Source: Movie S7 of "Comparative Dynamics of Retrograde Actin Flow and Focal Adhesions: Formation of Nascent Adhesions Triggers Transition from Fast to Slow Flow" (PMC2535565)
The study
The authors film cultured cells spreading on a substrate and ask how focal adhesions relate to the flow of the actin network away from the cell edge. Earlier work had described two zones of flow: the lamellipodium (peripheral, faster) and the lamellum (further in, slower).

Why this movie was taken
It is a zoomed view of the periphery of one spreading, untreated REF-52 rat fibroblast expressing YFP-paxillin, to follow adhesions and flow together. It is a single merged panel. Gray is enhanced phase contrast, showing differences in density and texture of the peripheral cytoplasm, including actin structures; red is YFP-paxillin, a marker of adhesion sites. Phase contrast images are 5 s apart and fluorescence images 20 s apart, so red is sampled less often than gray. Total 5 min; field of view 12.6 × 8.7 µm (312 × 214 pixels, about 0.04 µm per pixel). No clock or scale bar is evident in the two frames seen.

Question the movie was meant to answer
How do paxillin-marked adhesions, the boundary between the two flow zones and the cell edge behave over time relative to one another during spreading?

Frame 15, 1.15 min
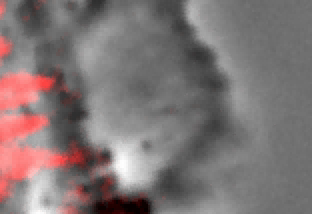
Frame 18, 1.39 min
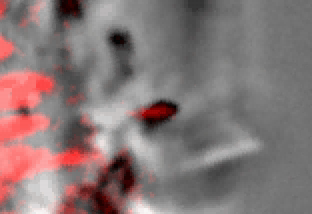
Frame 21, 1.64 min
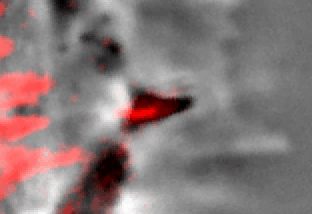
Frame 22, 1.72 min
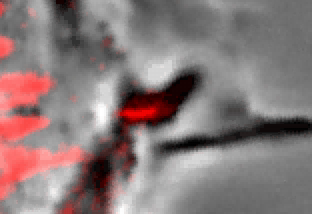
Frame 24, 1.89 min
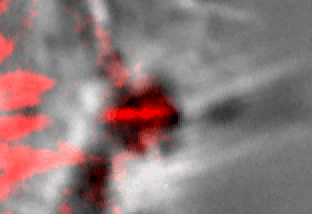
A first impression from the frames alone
Dense bodies condense in a row as the adhesion forms, but only one has a clear paxillin streak. Seen: at 1.15-1.23 min small dense spots appear within the sheet both near the new streak and to its sides. By 1.39-1.64 min dense bodies lie above, at and below the adhesion in a rough arc, yet only the central one coincides with a paxillin streak. The lateral bodies later slip or disperse while the central one stays. Inference: the first step of boundary relocation may be an edge-parallel condensation or buckling of the actin sheet several micrometres long, and the adhesion then selects which part persists. This differs from material simply piling up on one pre-existing clutch.

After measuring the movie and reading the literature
Dense clumps beside a new adhesion slide inward
In one filmed event, three dark clumps appeared almost together in the thin edge of a spreading cell; the two without a paxillin streak slid inward for about 20 seconds while the outer tip of the one at the new adhesion stayed put.

What cannot be tested comes first. Red is sampled every 20 s, and actin, myosin, integrin and sheet height were not imaged in this movie. Whether the sheet condenses before or after the adhesion starts is therefore unresolved here, and any cause is inference.

What is seen is one event with three bodies. A lower dark spot appears at frame 15 and an upper one and a central one at frame 16. They are separate from the start, and no continuous arc joins them. Only the central body carries a paxillin streak: mean red 58 against 2.5 and 0.6 at frame 16, and 80 against 6 and 24 at frame 20, the 24 being mostly diffuse. From frame 16 to 20 the outer tips of 2 of 2 side bodies move inward at 2.6 and 3.0 um/min, while the central tip moves about 0.2. Centroids do not separate them (2.4 against 2.6 and 2.6), because the central body grows rearward. So pinning shows at the outer tip only.

On order, faint paxillin is present at the future site in 2 of 4 earlier samples, above all 240 control windows. In the other two, including the last one before the bodies, nothing remains once a recurring speck is removed. This weakens 'adhesion first' in this movie. In Movie S6, 2 of 2 new sites show paxillin when the dark area is smallest, and the dark area grows afterwards. Taken together, condensation-first is not supported but not excluded.

As a general rule, 'bodies without paxillin drift' is not clean. Over both movies 8 of 12 paxillin-poor tracks move inward: 2 of 2 here and 6 of 10 in S6; the four outward ones come late in S6. Paxillin-rich S6 bodies move in either direction. Dark bodies also occur on poly-L-lysine, where the paper says focal adhesions do not develop, but they are mostly smaller and their identity is untested.

The reading I keep, at 0.5 for this event, is that a thin sheet thickens in several places and an adhesion pins the outer end of one. Weak adhesions in the side bodies remain possible.

The source paper reports the central accumulation and later ruffling, and Fig. 2C shows the side spots without comment. Unanchored REF52 lamellipodia are known to ruffle and adhesions to reduce this. New here is only the description and tip tracking of two side bodies in one event.

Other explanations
1. Condensation or buckling first, adhesion selects later (first reader). For: lower spot one frame before the central body; spots separate from first sight; no paxillin at the last pre-body sample once the speck is removed. Against: transient paxillin at the site in 2 of 4 earlier blocks; S6 2 of 2 sites with paxillin detected at the dark minimum; no continuous arc. About 0.2.
2. Pile-up on a single clutch only (the paper's picture). For: central body. Against: side bodies appear within one frame, separate from it. As the whole story about 0.1.
3. Side bodies are weak or failed adhesions, with sub-threshold paxillin or other integrin components. Not testable here (floor, 20 s sampling, one marker); the upper body gains a little red by f20 and slows after it, which fits. About 0.12.
4. Focus effect, ruffle seen end-on with no actin thickening, or vesicles (upper body ring-like at f21). Height not measured. About 0.08.

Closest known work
PMC2535565 (source, opened, nearest): accumulation and flow arrest at the nascent adhesion; same central body, visible side spots, but side spots not described.
PMC4167701 (opened, keyword passages): REF52 lamellipodia without stable adhesion ruffle strongly and an adhesion locally reduces this; differs: filopodia shaft adhesions, soft gels, no tracked dense bodies.
PMC8553091 (opened, keyword passages): simulated arcs and filament bending near a focal adhesion; differs: pre-set adhesion, no discrete bodies.
PMC3863413 (opened, keyword passages): actin-rich early adhesion spots with beta3-integrin precede stable paxillin-rich adhesions; supports rival 3; differs: fluorescence spots, not phase bodies.
PMC3206032 (abstract in search results only): ventral F-actin waves precede integrin engagement.
What is left as new: only the description and tip tracking of two side bodies in one event.

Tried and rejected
Display hiding of paxillin by bright gray: blending is additive, so rejected apart from the floor. Claim that paxillin marks the site in all four earlier samples: withdrawn; only 2 of 4 hold without the recurring speck. Claim that paxillin-poor bodies drift and paxillin-rich ones do not, as a general rule: not upheld in S6; kept only as outer-tip behaviour in the main event. Spreading sideways from the central body: side spots separate from first sight. S8 actin versus paxillin timing: channels look too alike. S10 bodies as a control: present, about 7-18 per frame in the window, but mostly smaller (median 0.23 um2), with no paxillin channel, identity untested. Cross-correlation flow: noisy, negative in f7 and f9.

